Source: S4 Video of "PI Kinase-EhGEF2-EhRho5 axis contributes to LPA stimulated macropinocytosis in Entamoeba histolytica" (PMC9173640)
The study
The authors examine the small Rho-family GTPase EhRho5 in trophozoites of the human parasite Entamoeba histolytica. They ask whether it has a role in macropinocytosis (bulk uptake of extracellular fluid), using tagged proteins, gene silencing, inhibitors and live imaging, with and without the serum lipid LPA.

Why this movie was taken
It follows tagged EhRho5 in living trophozoites while a fluid marker is present. The cells carry a tetracycline-inducible GFP-EhRho5 (green). Texas Red dextran (red, 2 mg/ml) in the surrounding medium labels extracellular fluid and any fluid taken up. Cells sat on a glass-bottom dish in BI medium (no serum or vitamins) for 30-45 min, then dextran was added and imaging began immediately. No LPA or inhibitor is mentioned for this movie. Single merged green/red panel, confocal, 60x oil objective, about 1.6 s per frame, 90 frames; the printed clock runs from 0 to 2 min 23 s. The yellow scale bar's length is not stated.

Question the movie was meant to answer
Where is GFP-EhRho5 in living trophozoites exposed to labelled fluid, and does its distribution change over time?

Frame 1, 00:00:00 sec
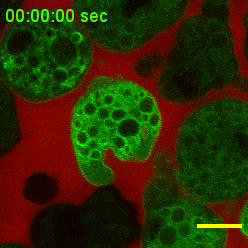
Entamoeba trophozoites crawl by extending actin-driven pseudopods and feed partly by macropinocytosis, in which the plasma membrane folds around medium and seals it into a vacuole. Rho GTPases act as switches in such processes: in general, the GTP-bound form works on membranes, held there by a lipid tail, and recruits effectors that remodel actin. The experiment asks which membranes EhRho5 occupies, while dextran marks outside fluid and any vacuole that has recently enclosed it.

At the start, the central trophozoite is packed with vacuoles. GFP-EhRho5 fills the cytoplasm between them and brightens into rims around several, so part of the pool probably sits on endomembranes. A thin line of signal also follows the cell surface, although blur against the dextran makes its strength hard to judge. Nearly all the vacuoles lack dextran, as expected if they formed before it was added; one small reddish patch may be early uptake.

The same cell extends a vacuole-free, dimmer lobe that curves around a pocket of medium. This could be a forming macropinocytic cup or just a bent pseudopod, since the pocket is still open. Neighbours range from bright and vacuolated to almost dark, probably reflecting uneven induction of the transgene.

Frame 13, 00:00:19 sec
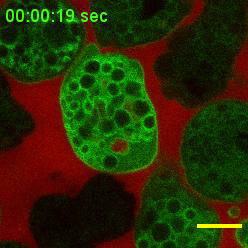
The central trophozoite has taken a gulp of medium, which settles the earlier question: the curved lobe was a macropinocytic cup. Within about 3 s the lobe swings across and nearly meets the opposite flank. By 6 s the pocket is a wedge tapering toward the former opening, and over the next 10 s it rounds into a vacuole. Actin probably drives the fast closure, with membrane fusion then sealing the vacuole and the wall relaxing. One optical slice cannot exclude a connection above or below, but the rounding favours a sealed compartment. Its dextran looks about as bright as the medium, as expected for fluid not yet much concentrated or diluted.

GFP-EhRho5 shows no clear burst on the cup or new vacuole; its rim is no brighter than those of older, dextran-free vacuoles, and mixing with the dextran signal could hide a weak coat. The lobe's dim, vacuole-poor cytoplasm now lies between the new vacuole and the cell edge.

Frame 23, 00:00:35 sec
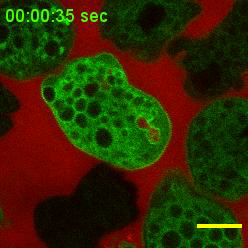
The new macropinosome is being remodelled rather than simply stored. Its rounded outline becomes lobed within about 8 s, and its profile narrows. At 32 s a second dextran-filled compartment appears beside it, and by 35 s the two touch or join as a dumbbell. It could be a piece budding from the macropinosome, another macropinosome docking to fuse, or two parts of one folded vacuole joined outside this optical slice. The narrowing therefore need not mean fluid loss.

GFP-EhRho5 now outlines the macropinosome more clearly, in stretches from about 24 s. This adds to the earlier note: some EhRho5 probably sits on its membrane after closure, though rims of dextran-free vacuoles look similar, so selective recruitment is not shown.

Faint dextran in a few deeper vacuoles could reflect fusion with incoming fluid or out-of-focus vacuoles. Meanwhile the trophozoite bends at a waist and bulges on the macropinosome's side, with vacuoles carried along, probably by actomyosin-driven cytoplasmic flow.

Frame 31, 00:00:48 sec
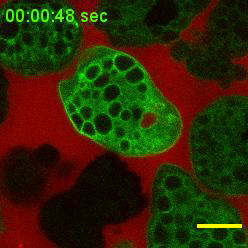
The macropinosome gathers back into one compartment. From 35 to 41 s its dextran-filled parts line up and join into a lobed sausage pointing at the cell edge. By 43 s the outer part tapers away, and by 48 s one smooth oval remains. Fusion of two macropinosomes or a folded vacuole relaxing would both look like this; its dextran shows no clear concentration.

A bright GFP-EhRho5 patch appears at the collapsing outer end at 43 to 46 s and fades to a diffuse haze by 48 s. This is the first transient local enrichment seen here. It could be brief recruitment, but crumpled membrane left as the lobe emptied would also stack signal.

The plasma membrane and dextran-free vacuole rims look sharper, especially where vacuoles pack against the flank. EhRho5 may be shifting onto membranes, but vacuoles entering and leaving the slice suggest that focus contributes. At the far end, two vacuole-poor lobes now flank a notch of medium, perhaps a new cup, still open.

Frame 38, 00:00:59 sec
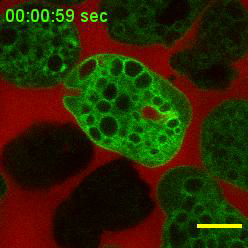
The trophozoite is still remodelling its first macropinosome. A dextran-filled side compartment reappears by 50 s, so the single oval at 48 s was not a final merged state; the vacuole is probably folded or partly outside the slice. From 54 to 59 s it tapers toward the flank into a GFP-EhRho5-rich patch. This enrichment lasts longer than the earlier one, favouring a real EhRho5-bearing membrane domain, though tightly folded membrane or clustered small vacuoles could still stack signal.

At the far end, the notch disappears by 51 s as a dim, vacuole-poor lobe fills the edge. By 54 s a narrow slot is present, and it remains open at 59 s. It may be a new cup or the old one returning to the slice. Beside it, a GFP-EhRho5-rimmed vacuole contains dextran dimmer than the medium, while an adjacent dextran patch shrinks. Fusion of fresh fluid with an older vacuole could explain this, but their sudden appearance suggests movement through focus too.

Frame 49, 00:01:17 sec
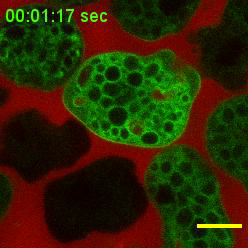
The trophozoite completes a second gulp at the end where the slot lay open. The slot is gone by 62 s, leaving a small dextran-containing compartment inside the vacuole-poor lobe; it remains there at 77 s, with a clearer GFP-EhRho5 rim. This supports the slot having been a macropinocytic cup and EhRho5 marking the sealed vacuole, although focus could also sharpen the rim.

On the opposite side, the EhRho5-rich patch beside the first macropinosome persists, mixed with hazy dextran, and at 74 s a distinct, brightly rimmed dextran compartment appears within it. This strengthens the case for a local membrane domain, probably a cluster of folded or fusing macropinosomes. By 77 s that compartment is no longer distinct and the first macropinosome's profile is smaller, through fluid transfer or movement out of the slice.

Meanwhile a dim, vacuole-poor pseudopod spreads there, then quickly splits by 77 s into two lobes around a blurred notch, possibly another cup. Patchy dextran in a deeper vacuole from 67 s may reflect trafficking or focus.

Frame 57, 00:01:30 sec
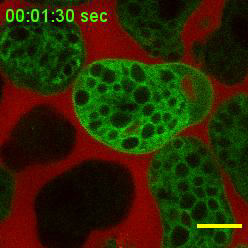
The trophozoite takes a third gulp, so the notch suspected at 77 s was a macropinocytic cup. Its two lobes stay apart around open medium until about 85 s. A dim, vacuole-poor lobe then sweeps across, and by 90 s a dextran pocket lies inside a smooth crescent of cytoplasm. Slow holding followed by closure within about 5 s resembles the first gulp and fits rapid actin-driven extension, although sealing above or below this slice is unproven. GFP-EhRho5 again shows no clear burst on the closing cup, and the new pocket's edge is weak. Any enrichment on the vacuole membrane therefore probably comes later.

The first macropinosome and its EhRho5-rich patch fade by 82 s, as do the dextran compartments at the opposite end. Dextran-free vacuoles reshuffle at the same time, so movement out of the slice is likelier than simultaneous emptying. The deeper, patchy dextran vacuole persists and narrows, supporting a real internal compartment over passing blur.

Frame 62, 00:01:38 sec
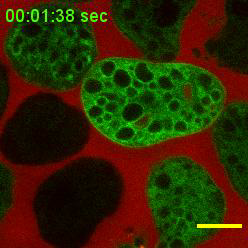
The trophozoite draws its third gulp inward by flooding the new pseudopod with vacuole-rich cytoplasm. At 92 s the lobe beyond the dextran pocket is still dim and nearly free of vacuoles; by 93 s vacuoles appear in it, and by 98 s they fill it to the tip. Actomyosin contraction at the rear probably drives this streaming, though some vacuoles may enter from above or below the slice. The pocket, now surrounded by cytoplasm, behaves like a sealed macropinosome. Its profile narrows and shortens, but this could be tilting or squeezing as easily as fluid loss.

GFP-EhRho5 brightens in the lobe as that cytoplasm arrives, so this is probably bulk redistribution rather than recruitment. The young macropinosome still lacks a distinct rim. By contrast, the deeper dextran vacuole sharpens into a rimmed compartment pressed against a large dextran-free vacuole. The latter stays dark, so the two touch without visible mixing. This fits EhRho5 marking older vacuoles more clearly than fresh ones.

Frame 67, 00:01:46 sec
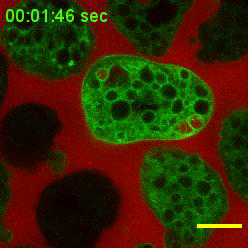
The trophozoite now shows a different set of fluid-filled vacuoles, in a pattern suggesting that older macropinosomes are returning to the slice. The third gulp's pocket fades by about 103 s and the deeper dextran vacuole by 104 s, while dextran compartments appear at both ends without an open cup. Vacuoles reshuffle and outlines change in neighbours too, so focus drift probably contributes. The compartments may include the earlier gulps, supporting the view that those had not emptied.

Near one end, a narrow dextran compartment lies beside a dextran-free vacuole at 103 s; at 104 s a large, angular vacuole with dilute dextran occupies their place. Fusion would explain both the dilution and the slack shape, but a focal change could mimic it.

GFP-EhRho5 strongly rims the small dextran vacuole beside it and a pair near the opposite flank, but only weakly rims the diluted one. EhRho5 therefore appears unevenly distributed among macropinosomes, perhaps by maturation stage.

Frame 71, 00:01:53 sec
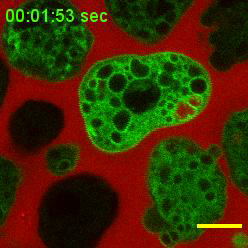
The trophozoite keeps two macropinosomes pressed together near one flank without merging them. Their dextran stays divided by a continuous GFP-EhRho5-bright wall throughout these 7 s, so close contact alone does not lead to prompt fusion. The wall probably contains both vacuole membranes, so its brightness may come from stacking. However, signal along their free edges supports EhRho5 on the macropinosomes themselves. The pair's profile enlarges slightly, but their dextran stays at about 0.9 of the medium's brightness, which rises in the image over the same seconds, so there is no sign of new drinking or concentration.

At the other end, the angular, diluted vacuole resolves by 108 to 109 s into a narrow dextran strip beside a dextran-free vacuole, weakening the earlier fusion interpretation; overlap in depth is likelier. In the cell's middle, a dark compartment about four times the profile area of the largest nearby vacuoles opens from a slit in about 5 s. It has a much weaker EhRho5 rim than the vacuoles around it, so it may be the nucleus or a different kind of vacuole entering the slice; no nuclear marker decides. Meanwhile the cell bends inward at one flank and streams its vacuoles, probably through actomyosin contraction. EhRho5 remains on many dextran-free rims too, so it is not selective for fresh macropinosomes.

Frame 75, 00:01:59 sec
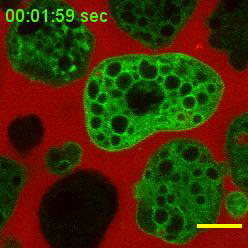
The trophozoite pushes one end forward and carries its vacuoles into it, and the paired macropinosomes are displaced on the way. Their divided profile blurs at 114 s and shrinks to a hazy patch by 117 s, leaving a small, GFP-EhRho5-rimmed dextran vacuole and a few flecks at 119 s. Dextran-free vacuoles come into view beside them as that end tapers to a point, so cytoplasmic flow probably moves them out of the slice. Breakup into smaller vacuoles is possible, but emptying is not shown. A small dextran compartment appears near the opposite flank by 117 s without an open cup, again suggesting an older vacuole moving into view.

A dimmer, patchily labelled neighbour again shows a compact GFP-EhRho5 spot against a dextran-free vacuole at 116 to 119 s. Such spots, up to about twice as bright as its cytoplasm, have come and gone beside its vacuoles since the first half minute, so this is a recurring feature of that cell and no new response to fluid. It could be clustered small vesicles or a local EhRho5 domain. Another neighbour's vacuole-poor side lobe is drawn into its body outline while large vacuoles appear beside it, consistent with pseudopod retraction or reabsorption.

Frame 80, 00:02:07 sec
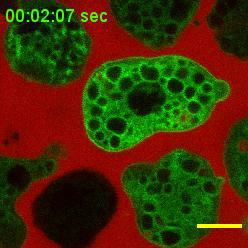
The central trophozoite pushes out a new lobe that looks like a bleb. Its tip is still pointed at 125 s, yet by 127 s a rounded, vacuole-free bulge on a narrow neck stands there. This speed and shape suggest internal pressure lifting membrane off the actin cortex, a known way for Entamoeba to advance, rather than slower actin-driven extension. GFP-EhRho5 follows its surface as a thin line, without clear enrichment.

Where the paired macropinosomes were lost, hazy dextran remains, and by 125 to 127 s several small, EhRho5-rimmed, mostly dextran-free vacuoles surround it. Fragmentation would fit, but they could be older vacuoles entering the slice, so the macropinosomes' fate stays open.

A small, separate-looking profile joins a dim neighbour through a bridge by about 124 s, so it was probably that cell's pseudopod all along. Rimmed vacuoles appear within it while its far end fades, probably moving out of focus. Another neighbour has regrown a side lobe. The patchy neighbour's compact EhRho5 spot again loses prominence by about 124 to 125 s, as its earlier spots did.

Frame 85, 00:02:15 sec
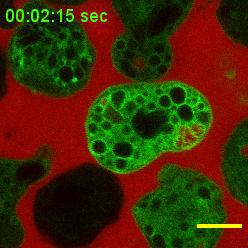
A neighbour's lobe appears to shove the central trophozoite. Between 129 and 130 s the whole body, bleb included, moves away from that neighbour by about a third of the scale bar, keeping much the same vacuole pattern, just as a vacuole-rich lobe arrives against its flank. Several other neighbours hold their position, so contact pressure explains this better than drift or focus alone. The lobe swells through its narrow neck from 130 to 135 s, apparently carrying a dextran vacuole with it, as pressure-driven streaming would.

The central cell still holds much of its swallowed fluid. The hazy patch left by the paired macropinosomes sharpens by 130 s, then broadens abruptly by 134 s into a large area divided by GFP-EhRho5-bearing strands. No cup is open there, so these are probably packed or folded macropinosomes brought into the slice as the cell is displaced. The strands support EhRho5 on macropinosome membranes, although adjoining walls would stack signal. At the other end, an angular vacuole with dilute dextran persists from 129 s, favouring a real mixed or maturing compartment. The bleb-like lobe persists until 132 s but is absent at 134 s, through retraction or movement out of focus.

The patchy neighbour's compact EhRho5 spots are prominent again.

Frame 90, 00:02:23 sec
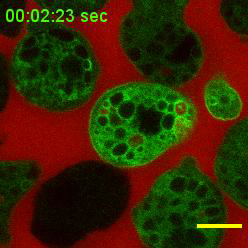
The central trophozoite, still pressed by its neighbour's swelling lobe, pulls in the end that held its crowded macropinosomes and goes from a bent, elongated body to a rounder one within about 5 s. Cortical actomyosin contraction probably drives this, but its profile also shrinks by about a quarter from 135 to 143 s, so the push may be tilting or lifting it as well. The strand-divided dextran area shrinks by 138 s. Two small dextran vacuoles with GFP-EhRho5 rims stand there at 140 s, and one with a bright rim at 143 s beside residual haze. This supports a cluster of separate, EhRho5-bearing macropinosomes over one folded vacuole. The dilute vacuole rounds up and stays rimmed until 142 s, but several cells change pattern at 143 s, so its fading is probably focal.

The neighbour's lobe fills until its neck widens, as streaming cytoplasm would do. A small, bright profile with surface-line signal enters nearby, either a small cell or another cell's pseudopod.

Over the whole movie, EhRho5 occupies cytoplasm, a thin surface line and many vacuole rims, with and without dextran. Local enrichments come and go, but no lasting cell-wide shift or clear burst on closing cups is seen.

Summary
Trophozoites drink by pushing out probably actin-driven lobes that curve around medium and seal it into macropinosomes, which cytoplasmic streaming then carries among older vacuoles. The central cell apparently gulped three times. A curved lobe present at 0 s closed within about 6 s, and its pocket had rounded by 16 to 19 s. A slot at the opposite end, open at 54 to 59 s, was gone by 61 s, leaving a small dextran compartment. A third cup, held open until about 85 s, closed by 90 s and was engulfed by vacuole-rich cytoplasm by 98 s. Macropinosomes changed shape, touched and clustered, but fusion was never certain. Two stayed divided by an EhRho5-bearing wall at 106 to 113 s. The cell extended a bleb-like lobe at 127 s, was displaced about a third of the scale bar at 130 s as a neighbour's lobe arrived against it, and rounded up by about 141 s. Several dextran vacuoles remained at the end, most of the vacuoles still lacking dextran. Movement through one optical slice limits tracking of individual vacuoles.

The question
The movie answers partly. GFP-EhRho5 occupies cytoplasm, a thin surface line and vacuole rims. Dextran-free vacuoles carry it (0, 48, 98 s), so it is not restricted to fresh macropinosomes, and some dextran vacuoles are clearly rimmed (77, 106 to 113, 143 s). A GFP-only trophozoite in this study's companion S5 recording shows no such vacuole rims, while GFP-EhRho5 cells there do, so the rims probably reflect EhRho5 rather than GFP, though that is one cell under other display settings. Its distribution changes locally: rims become clearer after closure, and patches come and go beside macropinosomes (43 to 46, 54 to 77 s). No burst marks closing cups, and no lasting cell-wide shift is evident. The medium's dextran signal rises by about a quarter between 106 and 125 s and GFP signal rises somewhat too, so brightening then is not evidence of recruitment. Dextran overlap, overexpression and the lack of a membrane marker leave true surface enrichment unresolved.

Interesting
1. EhRho5 may join macropinosomes during maturation rather than drive closure. The first one's rim matched nearby cytoplasm until about 13 s and was roughly 1.2 to 1.3 times brighter from 19 to 37 s; the third pocket still had no rim about 10 s after closing. In the same parasite, another Rho GTPase, EhRacM, is absent from cups and decorates macropinosomes about 40 s after cup formation, once their actin coat is shed [PMC11560011]. Confidence is low to moderate, because few vacuoles were followed and the first began beside a dim lobe. Fast volumetric imaging with membrane and actin markers could measure rim signal against vacuole age.

2. EhRho5-rich patches lie beside macropinosomes (54 to 77 s), and compact spots recur against one neighbour's dextran-free vacuoles (about 26 to 45, 101 to 119 and after 132 s). They could be tethering or fusion domains, or merely stacked membrane. Confidence is low. Super-resolution or correlative electron microscopy, plus a GTP-locked mutant, could separate these.

3. A large dark compartment that opens in the central cell from about 109 s has only a weak EhRho5 rim, unlike the vacuoles around it. It may be the nucleus or a vacuole class that lacks EhRho5; confidence is low. A DNA stain would decide.

